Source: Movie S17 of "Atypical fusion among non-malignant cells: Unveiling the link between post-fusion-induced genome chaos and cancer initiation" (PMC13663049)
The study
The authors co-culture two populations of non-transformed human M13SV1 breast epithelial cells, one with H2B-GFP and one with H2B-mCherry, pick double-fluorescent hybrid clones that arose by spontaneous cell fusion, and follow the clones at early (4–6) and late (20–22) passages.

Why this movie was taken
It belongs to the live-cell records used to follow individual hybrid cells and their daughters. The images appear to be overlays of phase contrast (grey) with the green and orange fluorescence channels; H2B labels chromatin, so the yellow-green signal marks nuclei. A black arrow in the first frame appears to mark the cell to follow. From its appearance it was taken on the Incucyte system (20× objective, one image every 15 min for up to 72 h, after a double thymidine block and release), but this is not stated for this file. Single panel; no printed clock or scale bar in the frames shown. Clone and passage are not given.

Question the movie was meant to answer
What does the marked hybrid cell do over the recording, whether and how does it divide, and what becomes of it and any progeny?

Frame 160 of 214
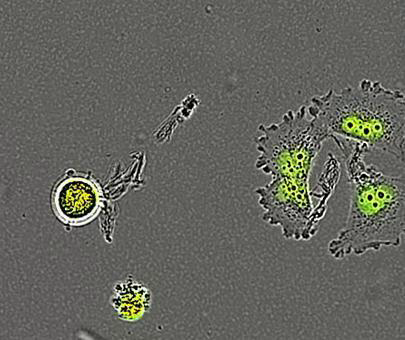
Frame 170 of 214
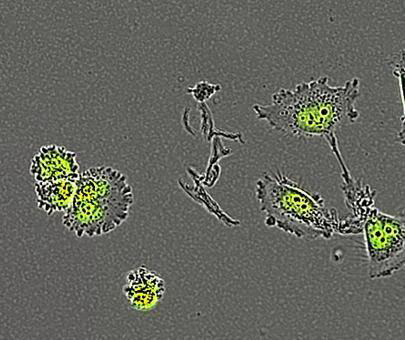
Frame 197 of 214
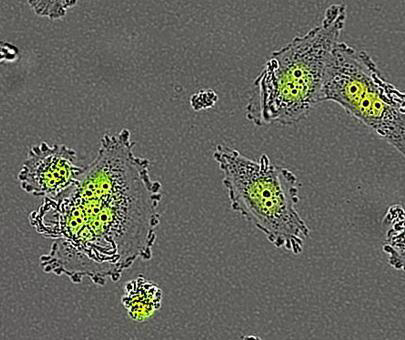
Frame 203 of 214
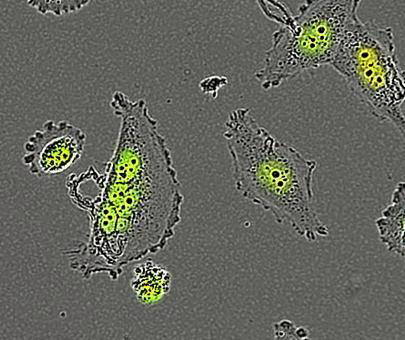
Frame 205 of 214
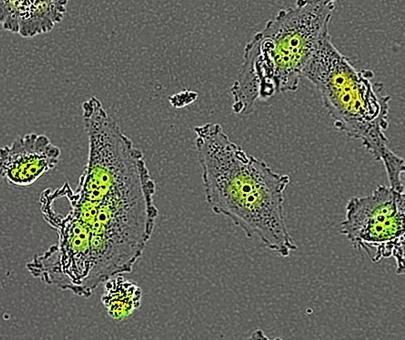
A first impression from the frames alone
Abnormal second division of a multinucleate hybrid yields a small mononucleate cell and a large multinucleate one, both still viable-looking. Frames: a cell that failed its first cleavage rounds again, breaks into several H2B-containing lobes at 164 and looks like three bodies at 170. It resolves into a small cell with one compact nucleus and a large cell with a cluster of nuclei. The small cell separates by 203, and both have nucleoli and ruffling edges at 213. Inference: a failed division followed by a very uneven one could partly reduce ploidy and generate subclones with different genomes within about two days. Known: extra centrosomes in polyploid cells can give multipolar spindles. Nuclear area is not DNA content, and about 10 h of apparent health after separation becomes likely does not show clonogenic survival.

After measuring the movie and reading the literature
Three-way split collapses into two unequal cells
A hybrid cell that had failed to divide tried again, broke into three visible bodies, and two of them merged back, leaving one small one-nucleus cell with about a sixth to a quarter of the chromatin signal and one giant many-nucleus cell, an outcome already described for other multinucleate cells.

What could not be tested comes first: spindle poles, membranes, DNA content and the later fate of the progeny are not in this record. It shows one cell and one event.

The event is real. The marked hybrid first tries to divide at frame 34, showing three lobes, and collapses into one cell by 38. Afterwards its nuclear signal is 2.0 times that of each daughter of a normally dividing neighbour, as expected if it kept everything. It rounds up again at 155-163 and cleaves violently at 164-166. By 169-171 three chromatin-bearing bodies are visible. The boundary between the middle and large bodies disappears between 176 and 179, while the third stays apart. A thin thread ties it to the large cell until 202.

The result is one small cell with one compact nucleus and one large cell with a cluster of nuclei. While both are spread (190-196), the small cell holds 21-24% of the pair's signal; after it contracts the figure is mostly 15-19%. Normal sisters in the same movie split 47:53. A check went against my first reading: the mother's own signal fell about fourfold on rounding, so the later, lower share is not a measure of DNA. About a quarter is the safer figure, and is what one part of a three- or four-way division would receive.

So the observation stands, but the mechanism needs correcting. This was probably a multipolar split followed by merging of two bodies, rather than a simple, very uneven cleavage. Lower ploidy in the small cell is plausible but untested, and the large cell keeps most of the chromatin. Viability is weaker than implied: at 213 the small cell is partly rounded and haloed, and the record ends about 12 h after the split.

Similar outcomes appear in 2 of 3 other live-cell movies opened: MOESM20 and MOESM16, where the small cell persisted about 150 frames without dividing. MOESM18 does not show it. These are published examples, not a sample.

The paper captions S17 as a multinucleated hybrid dividing tetrapolar, scores multipolar mitosis, refusion and failed cytokinesis, and argues that aberrant progeny survive. It does not describe this movie's final pair. Main Fig 3 could not be viewed; S1 and S5 do not show the experiment.

The sequence is known: multinucleate RPE-1 cells made by chrysotile split into three and fuse to two, and multipolar mitosis gives unequal chromosome numbers by FISH. What remains open is whether such small daughters found colonies.

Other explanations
- Asymmetric bipolar cleavage (about 10%): three bodies speak against it, but pole number is not imaged and one body could be a bleb carrying chromatin.
- Amitotic budding (about 2%): the cell rounds fully for about 2 h before cleaving.
- Furrow regression between bodies that never separated, rather than fusion of separated cells: a variant of the leading explanation; about 50:50, no membrane label decides it.
- Overlapping neighbour taken for a daughter (<2%): the cell is alone at 155-163 and bodies are continuous between frames.
- Display or rounding artefact creates the inequality: it does affect the size (15-19% rounded against 21-24% spread), but is unlikely (<5%) to create it, because the area share is also 24-26% while spread at 190-196 and sisters measure near 47:53.
- Small daughter is dying: not excluded; it is haloed and compact at 203-213.

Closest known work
- PMC4891019 (opened), nearest: H2B-GFP LC-HK2 and RPE-1 cells; cytokinesis regression gives multinucleate cells that enter multipolar mitosis; Fig 3F: a multinucleate RPE-1 cell divided into 3 cells that fused to give 2 daughters. Same sequence; differs in chrysotile trigger and cell type. Left as new: only that it occurs in fusion-derived breast epithelial hybrids, which the source paper itself reports as classes.
- PMC2289843 (opened): multipolar mitoses give unequal chromosome numbers by FISH and variable DNA content; includes HEK293.
- PMC6721694 (opened): polyploid cells from cytokinesis failure or fusion more often divide multipolar; heat stress, cancer cells.
- PMC2636893 (not opened, search text): fusion-derived hepatocytes undergo ploidy reduction.
- PMC5432067 (not opened, search text): giant Hodgkin cells arise by incomplete cytokinesis and re-fusion of tethered sisters.
- PMC7250578 (not opened, search text): centrosome clustering in new tetraploid cells.

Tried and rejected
- '16% of chromatin' and '0.60x a neighbour' as content estimates: withdrawn, because rounding alone lowers the signal about fourfold.
- Watershed split for 176-189: unstable, discarded for the failed frames.
- Counting bodies at 164-166 to decide three or four poles: blebbing and phase texture prevent it.
- Exact nuclear count in the large cell: nuclei abut.
- Clonogenic survival: recording ends about 50 frames after the split.
- Splicing: none found; only 213/214 repeat.

